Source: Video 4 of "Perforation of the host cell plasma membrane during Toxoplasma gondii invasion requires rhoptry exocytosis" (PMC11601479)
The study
The authors put Toxoplasma gondii parasites on cultured human foreskin fibroblasts (HFF) loaded with a calcium indicator, and film both by fast two-colour fluorescence microscopy to study the earliest interactions between parasite and host cell, in normal parasites and in parasites depleted of selected proteins.

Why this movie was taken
It is a close-up example of a single parasite on an indicator-loaded host cell. Green is the calcium indicator loaded into the host cell (Cal-520 if the identification is right; Fluo-4 in other movies), brighter when calcium rises. Red is a fluorescent anti-SAG1 antibody put on the parasite surface before filming. The parasite line is not stated for this movie. Single merged widefield panel, about 80 ms per frame; printed clock (h:min:s.ms) runs from 0 to 39.699 s. Scale bar 2 µm.

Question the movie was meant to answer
Does the green signal change during the parasite's interaction with the host cell, and if so where, when and for how long, relative to what the parasite does?

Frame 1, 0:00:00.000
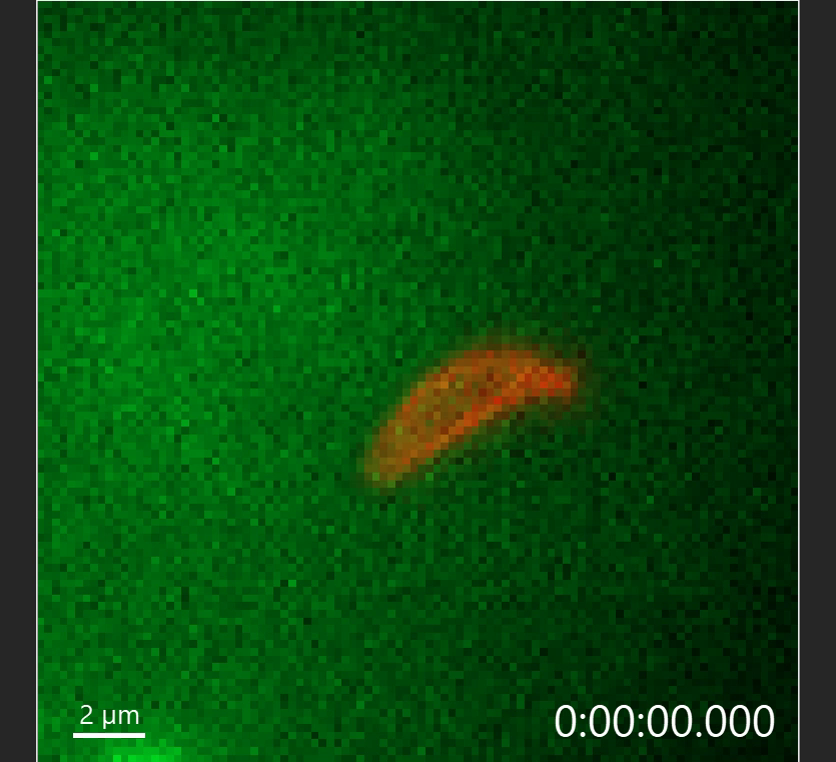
A single Toxoplasma tachyzoite lies on or just above a fibroblast that is at its calcium baseline, with no sign yet that the host is responding. Anti-SAG1 coats the parasite's surface and outlines a crescent about 7 µm long, normal for a tachyzoite. It has no constriction, so nothing here shows that entry has begun. Its apical end, which carries the secretory organelles, cannot be identified securely until it moves.

In other work, tachyzoites glide using an actin–myosin motor coupled to adhesins released from micronemes. The rhoptries then inject proteins into the host, including RON proteins that build the moving junction through which the parasite pulls itself in. Rhoptry discharge is thought to breach the host membrane briefly. Because cytosolic calcium is roughly ten-thousand-fold lower than outside, even a short-lived breach could let in enough calcium to light up the indicator near the apical tip. The movie tests whether, where and when that happens.

For now the host indicator is diffuse, grading from strong to weak across the field, probably because the fibroblast thins toward its edge. No focus marks either parasite tip. A bright patch several micrometres away, at the field's border, already exists and may be dye-rich host structure.

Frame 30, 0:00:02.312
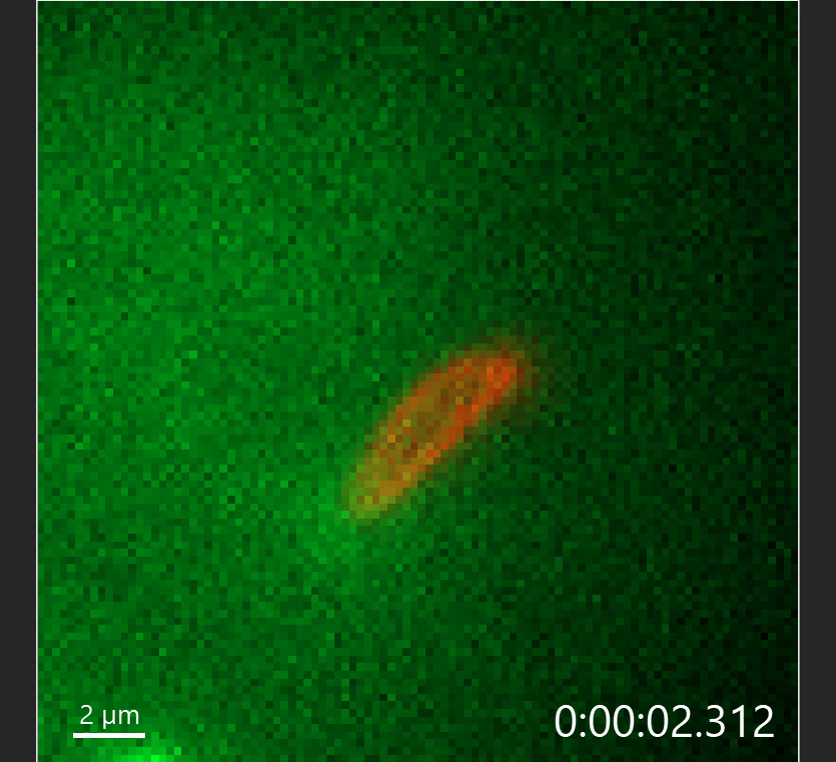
The host's first local calcium rise appears at the parasite's leading tip, with no sign yet that the parasite is entering. Over about two seconds the tachyzoite glides tip-first at roughly half a micrometre per second, its rear following as its curved body straightens, which makes the leading end very probably apical. The host indicator there is still at baseline at 2.233 s; one 80 ms frame later, at 2.312 s, it glows just ahead of and under the tip in a patch about 3–4 µm across, with a fainter skirt reaching 4–5 µm, while host cytosol beyond about 6 µm is unchanged.

That place and abrupt onset fit calcium leaking through a small breach and spreading with the mobile dye. In other work, host membrane conductance rises within tens of milliseconds before entry, and both the conductance and calcium transients depend on rhoptry exocytosis (PMC12549902), so the rhoptries are probably firing now. Release from host stores beneath the contact could look similar, and rhoptry secretion itself is unlabelled. The SAG1 outline shows no constriction, so the calcium signal precedes any visible entry.

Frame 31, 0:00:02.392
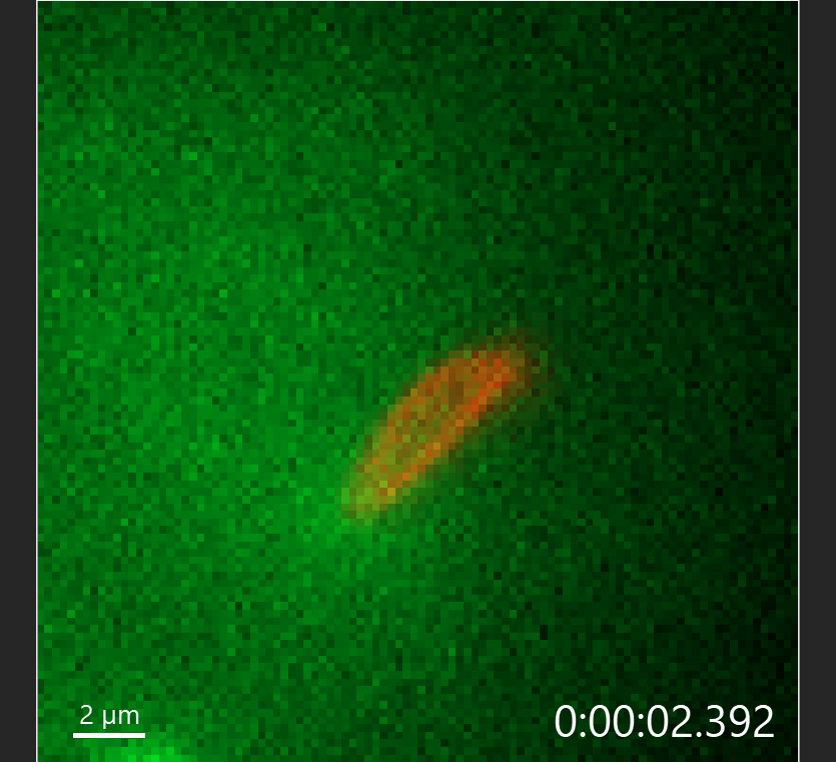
Calcium is still entering, or being released, at the parasite's tip while what is already there spreads through the host cytosol. Within a single 80 ms frame the glow becomes both brighter and broader: it gains about a quarter at its centre, reaches roughly 6–8 µm into the fibroblast on all sides of the tip, and about doubles when summed over the surrounding cytosol. Pure spreading of the first pulse would have dimmed the centre, so the source is still active. The strongest point stays at the tip, which supports a source there rather than a wave arriving from elsewhere.

Calcium-bound indicator diffusing at a few tens of µm² per second would move several micrometres in this time, so a continuing leak plus diffusion suffices without regenerative release from host stores, although this does not exclude it.

The tachyzoite has barely moved and its SAG1 outline remains unconstricted. The host signal is therefore growing while the parasite stays essentially in place, still with no visible entry.

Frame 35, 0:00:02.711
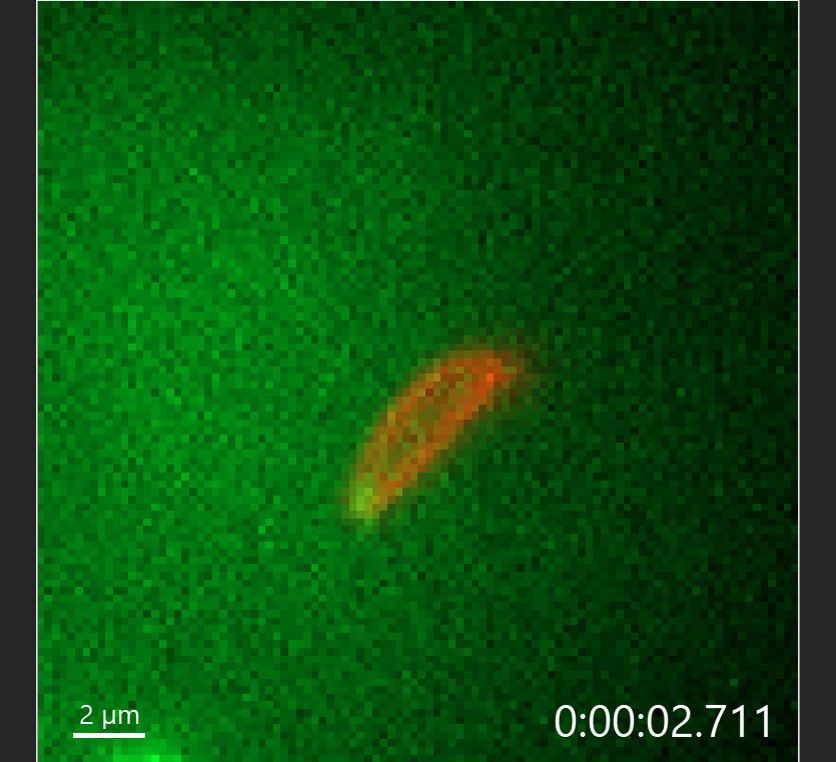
The host's calcium rise peaks and begins to fall, and a compact indicator signal emerges at the parasite's apical tip. The rise goes on growing until about 2.551 s, a quarter of a second after onset, then turns down. At 2.711 s the cytosol within 3 µm of the tip still holds about 60% of its peak increase, and the zone 5–8 µm away is near its maximum, so calcium and dye are draining outward from the contact rather than already being cleared. Growth that stops so soon suggests a breach open for only a few tenths of a second. In other work the invasion conductance lasts about 0.3 s (PMC12549902), which fits.

The remaining spot, under a micrometre wide, lies within the tip of the SAG1 outline. It stands out by about 2.6 s, as the halo around it weakens. One possibility is that indicator passed from host into parasite through a transient connection made at rhoptry discharge. A thin pocket of calcium-rich host cytosol under the tip would look the same in widefield. The tachyzoite has hardly advanced and shows no constriction, so entry is still not visible.

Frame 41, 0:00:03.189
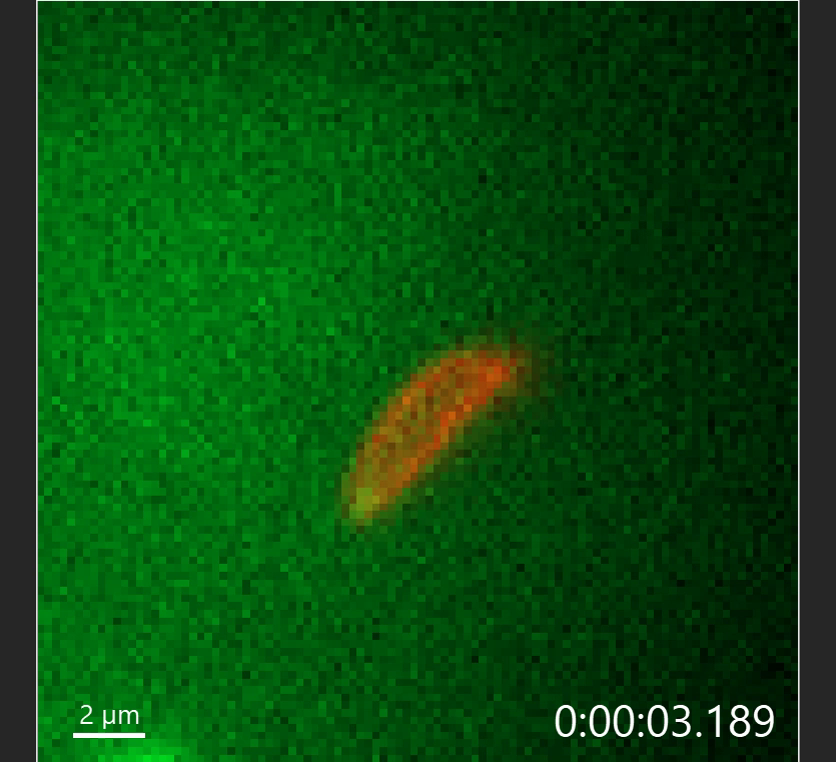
The fibroblast is clearing its calcium, while the compact signal at the parasite's apical tip persists. Host indicator around the tip falls from about 60% to a quarter of its peak increase, while the cytosol 5–8 µm away still holds about 60% of its own smaller peak, so the rise is spreading thin and being buffered or pumped away with a time constant near one second. It has not yet returned to baseline. No second rise starts at the tip, so any breach is probably closed, or leaking too little to detect.

The tip spot is clearest at about 2.8 s and weakens only slightly by 3.189 s. That persistence says something about where the indicator sits. Calcium-bound dye free in open cytosol, host or parasite, should spread out of a sub-micrometre spot within tens of milliseconds. The signal is therefore probably confined in a compartment at the apical end or in a narrow host pocket beneath it, or fed by a weak continuing leak.

The tachyzoite holds its position, with no constriction in its SAG1 outline. Gliding has paused at the contact site, and entry has not visibly begun almost 0.9 s after the calcium rise appeared.

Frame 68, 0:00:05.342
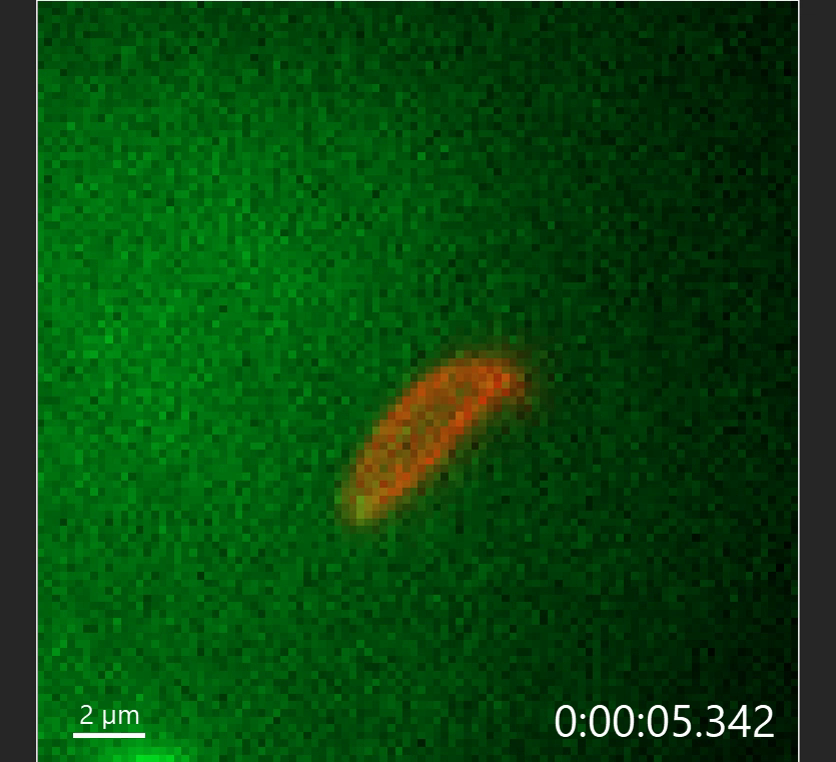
The tachyzoite stays attached by its apical tip for another two seconds without clearly entering, while the host finishes recovering. The fibroblast's indicator declines smoothly to within about 5–12% of the peak increase by 5.342 s, slowest far from the contact, and shows no second rise. The tip remains in place while the rear flexes slightly toward the concave side of the body and partly back. That is what a parasite held at its front would do, although the tip's attachment is inferred. A moving junction may be assembling there from secreted RON proteins, but none is labelled, and the SAG1 outline still has no constriction.

The compact apical indicator signal settles at about 70% of its greatest strength by 4 s and then stays nearly level to 5.342 s, about three seconds after the host rise began. It holds steady while the host calcium around it falls several-fold, so it does not simply follow host calcium. This favours indicator held in an apical compartment or a narrow host pocket over free dye in open cytosol. A weak, steady leak is less likely but remains possible.

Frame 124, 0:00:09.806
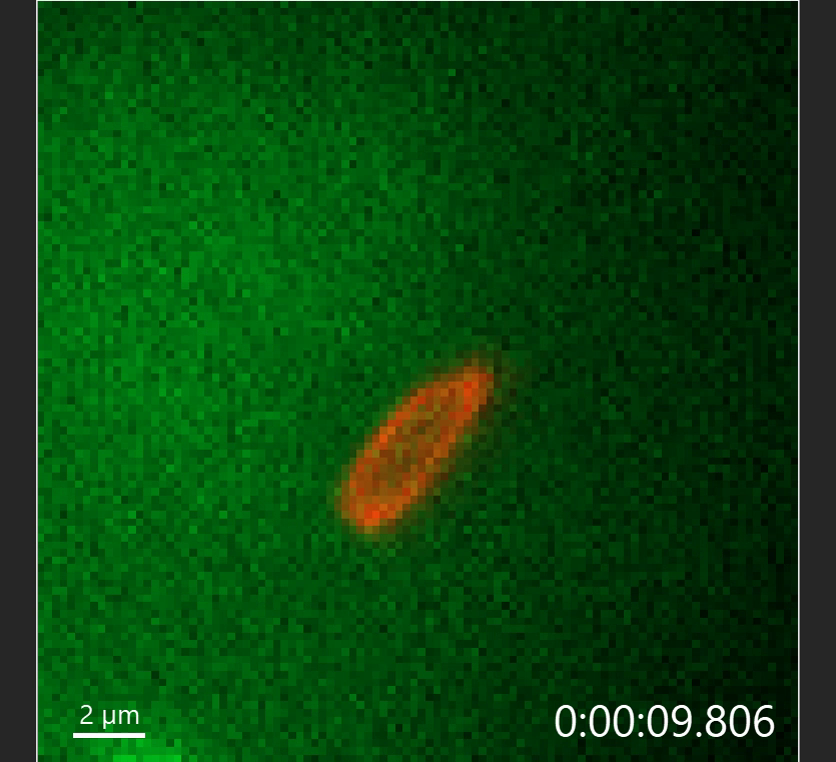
The compact apical indicator signal disappears as the parasite changes posture over the contact site, and the fibroblast is back at its calcium baseline. The signal starts to dim after about 5.5 s, is roughly half gone by 6.8 s and is lost in noise by about 8.5 s, so it lasted about 6 s and outlived the host rise, which decayed with a time constant near one second. No spot remains in the nearby host. The loss could reflect falling calcium, dye dispersing or leaking away, or the tip turning or sinking so the signal is hidden.

The tachyzoite meanwhile swings its hooked rear into line, mostly after 6.856 s. Its apical end now looks rounder and more strongly outlined by SAG1, its rear more tapered, and the outline shortens from about 6.8 to 6.2 µm. The leading edge stays put while the rear moves up about 0.5 µm. A crescent rolling about its long axis, or tilting, would look like this. So would the first stage of entry, with the apical tip passing out of the labelled outline, since in other work bound surface antibody can be stripped at the moving junction. The change of posture prevents a choice, so entry is possible but not secure about 7.5 s after the calcium rise.

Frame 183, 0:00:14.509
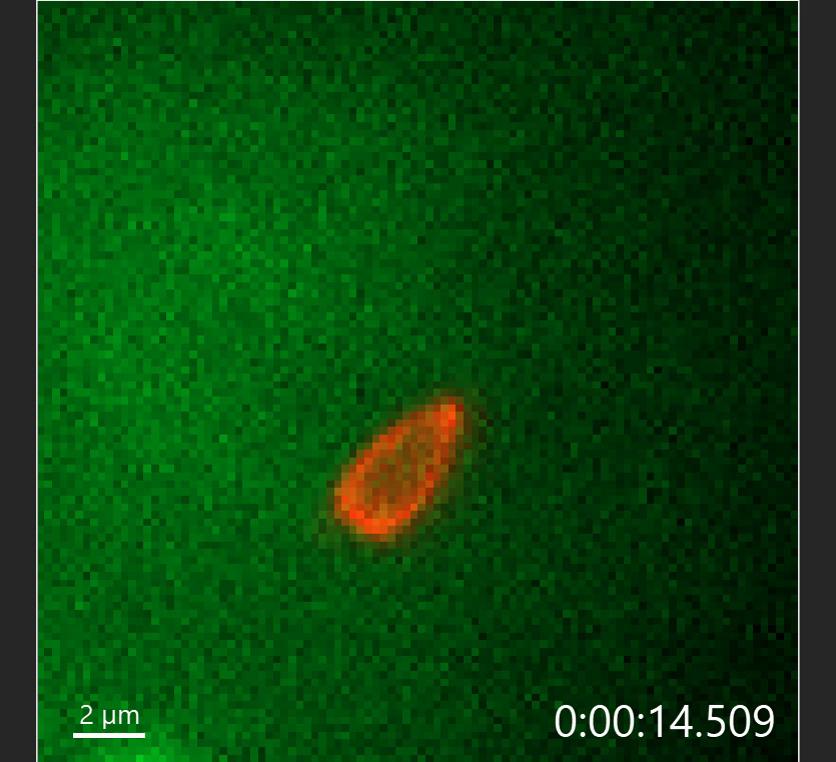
The tachyzoite has probably begun to enter the host. Its tapered rear advances steadily by about 1.1 µm over 4.7 s while the front shifts only slightly, so the SAG1-labelled body shortens from about 6.2 to 5.4 µm and broadens. In other work, bound surface antibody can be stripped off at the moving junction, so the labelled part would be what remains outside, its bright blunt front marking the entry point. The motor would then be pulling the parasite through at roughly 0.2–0.25 µm/s. Right at the end, from about 14 s, a very faint SAG1-labelled projection starts to show ahead of the blunt front, which may be the entered apical end. Tilting or contraction could also shorten the outline, but the rear stays in focus, and the junction is unlabelled.

The outline has no travelling constriction, but stripping of the entered part would hide one.

The fibroblast shows no second calcium rise, so any junction seems to seal well enough to prevent a detectable leak, roughly 12 s after the transient.

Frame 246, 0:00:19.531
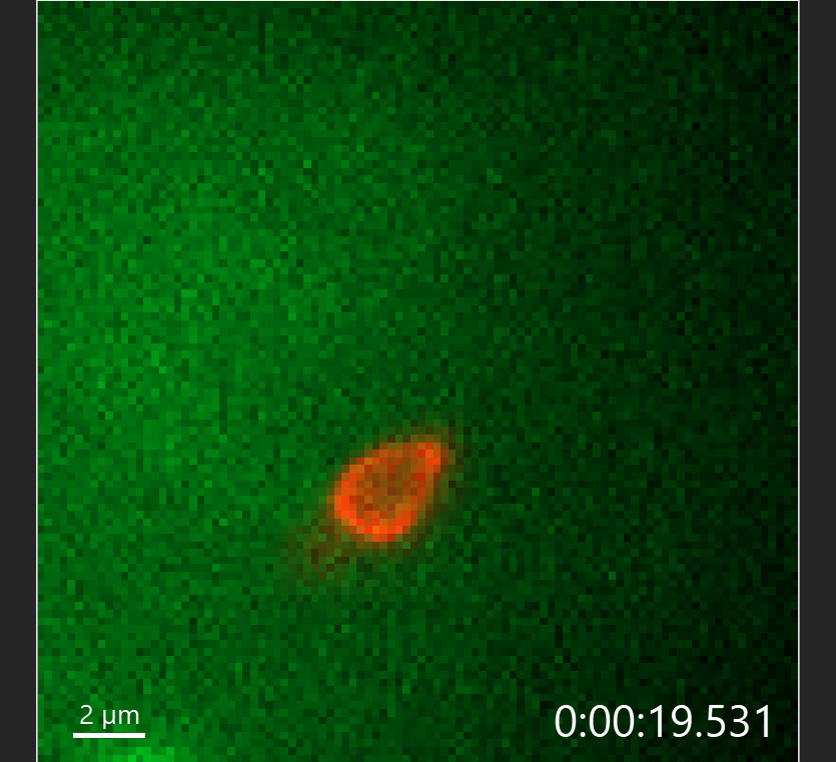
The tachyzoite is now entering the fibroblast, and its body has split into two zones. Ahead of the blunt bright front, a dim SAG1-labelled projection is barely detectable at 14.509 s, clear by about 16–17 s and roughly 1.5–2 µm long at 19.531 s. The bright part shortens from about 4.5 to 3.6 µm over the same time, its rear advancing at roughly 0.2 µm/s while the bright front stays put.

Growth on one side of a fixed boundary matched by loss on the other is what entry through a stationary moving junction would produce, with most bound antibody stripped from the entering surface. Tilt or contraction alone explains it poorly, although defocus may add to the dimness and the junction is unlabelled. The dim part is narrower than the bright part, consistent with squeezing at the boundary.

This strengthens the earlier reading that the bright outline was the part still outside. Host calcium stays at baseline throughout, so this stage of entry needs no detectable further rise.

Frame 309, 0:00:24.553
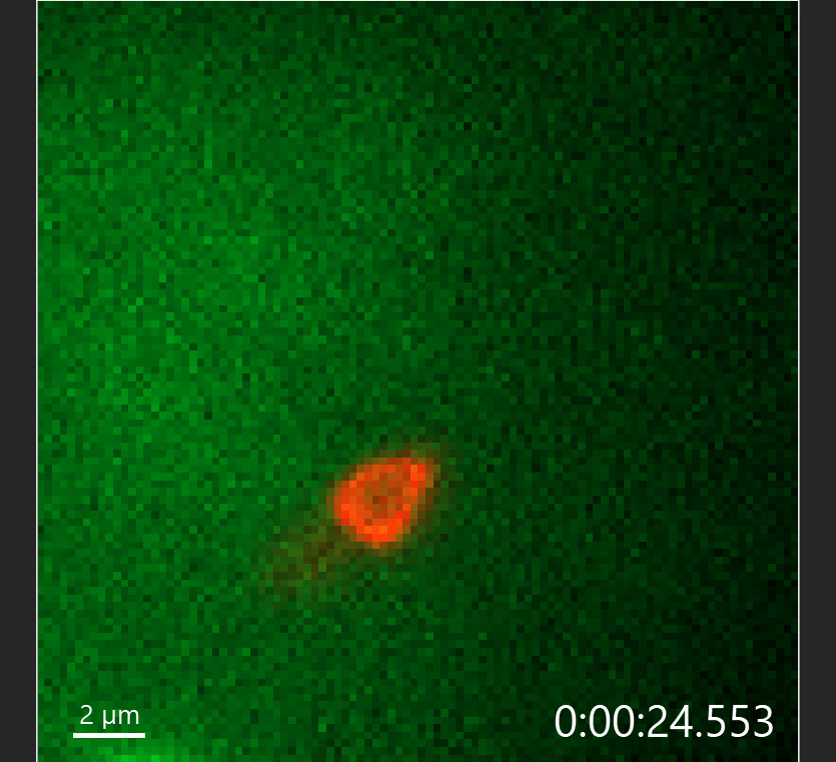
The tachyzoite keeps pulling itself into the fibroblast, somewhat more slowly, and nearly half of it may now be inside. The dim leading part lengthens from about 1.8 to 2.6 µm while the brightly labelled part shortens from about 3.3 to 2.6 µm. The tapered rear advances at about 0.14 µm/s, down from about 0.17, and the boundary between the two parts barely moves, as expected if the moving junction is anchored to the host. Entry may be slowing because the wider middle of the body, or the nucleus it carries, is reaching a tight junction, or because host cortex resists; the frames cannot distinguish these. In other work, entry pauses briefly when about a third of a wild-type parasite is in, and motor-deficient parasites stall about when the nucleus reaches the junction (PMC6893294).

Anti-SAG1 now looks brighter and less hollow over the part still outside. Antibody stripped at the junction may be accumulating on this shrinking surface, though rounding of the exposed body would also fill in the outline. The faint label ahead suggests incomplete stripping or blurred light.

The host indicator shows no new local rise, so the junction still admits no detectable calcium some 22 s after the transient.

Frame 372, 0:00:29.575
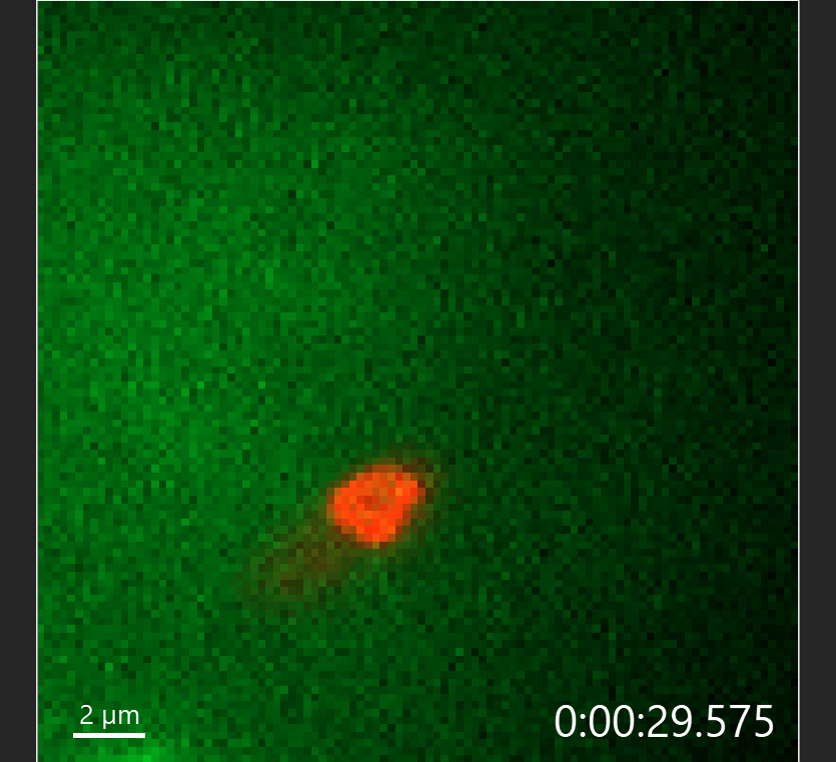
The tachyzoite continues its entry at a still slower pace, and about half of its length may now be inside the fibroblast. The dim leading part lengthens from about 2.6 to 3.0 µm, while the bright exposed part shortens from about 2.6 to 2.3 µm, so the rear advances at roughly 0.1 µm/s toward a nearly fixed boundary, against 0.14 µm/s before. This gradual deceleration, rather than a stall, fits the parasite's wider middle or its nucleus being squeezed through the junction, though host resistance or a weakening motor could act the same way.

Anti-SAG1 becomes brighter and more filled in over the exposed rear, which changes from tapered to blunt. Packing of stripped antibody onto a shrinking surface would explain this, although the signal is beginning to reach the top of the display range, which also hides the hollow centre. A faint rim behind the rear has been there throughout with much the same width, so it is best read as blurred light from the body rather than shed antibody.

The host indicator stays at baseline around both parts, so even with the parasite's wide region probably at the junction, no detectable calcium leaks in.

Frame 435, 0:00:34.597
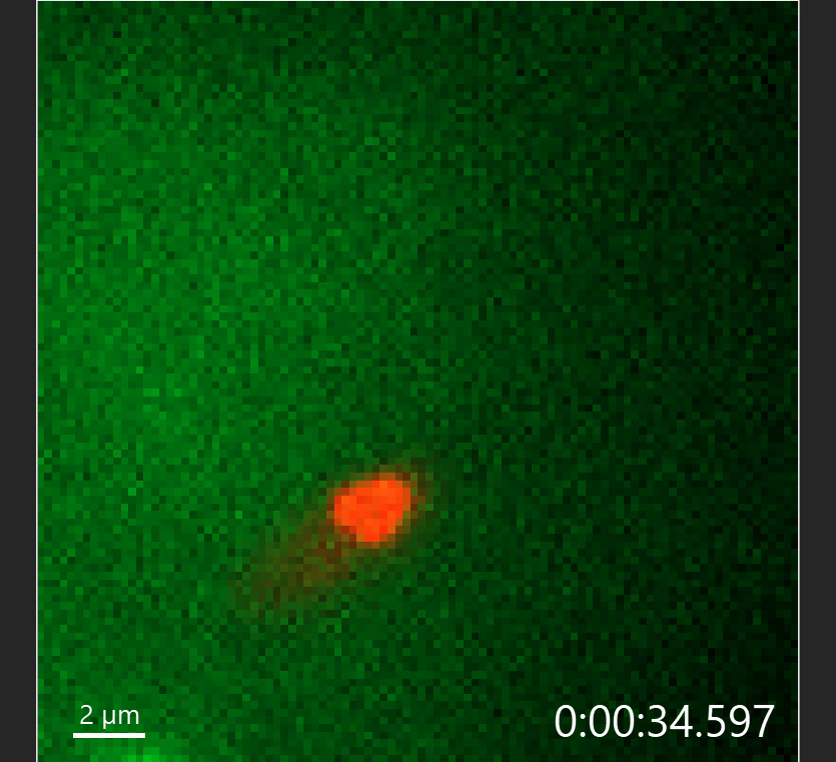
The tachyzoite is still driving itself into the fibroblast, but its pace has halved again, and probably more than half of its length is now inside. The dim leading part lengthens from about 2.9 to 3.3 µm as the exposed part shortens from about 2.3 to 2.1 µm, the rear advancing at only about 0.05 µm/s. The boundary between them hardly moves, and the whole outline stays near 6 µm. That balance favours passage through an anchored junction over tilting of the rear, which would shorten the whole outline. Progress is continuous at this scale but keeps fading, so resistance at the junction is rising or the motor is losing force.

The exposed rear is now almost uniformly bright with anti-SAG1. This fits stripped antibody being packed onto a shrinking surface, but much of the area has reached the top of the display range, so the loss of its mottled centre cannot be read as a real even coat.

The host indicator shows no local rise along the entered part or at the boundary. Some 32 s after the transient, calcium entry remains undetectable while the parasite is still advancing.

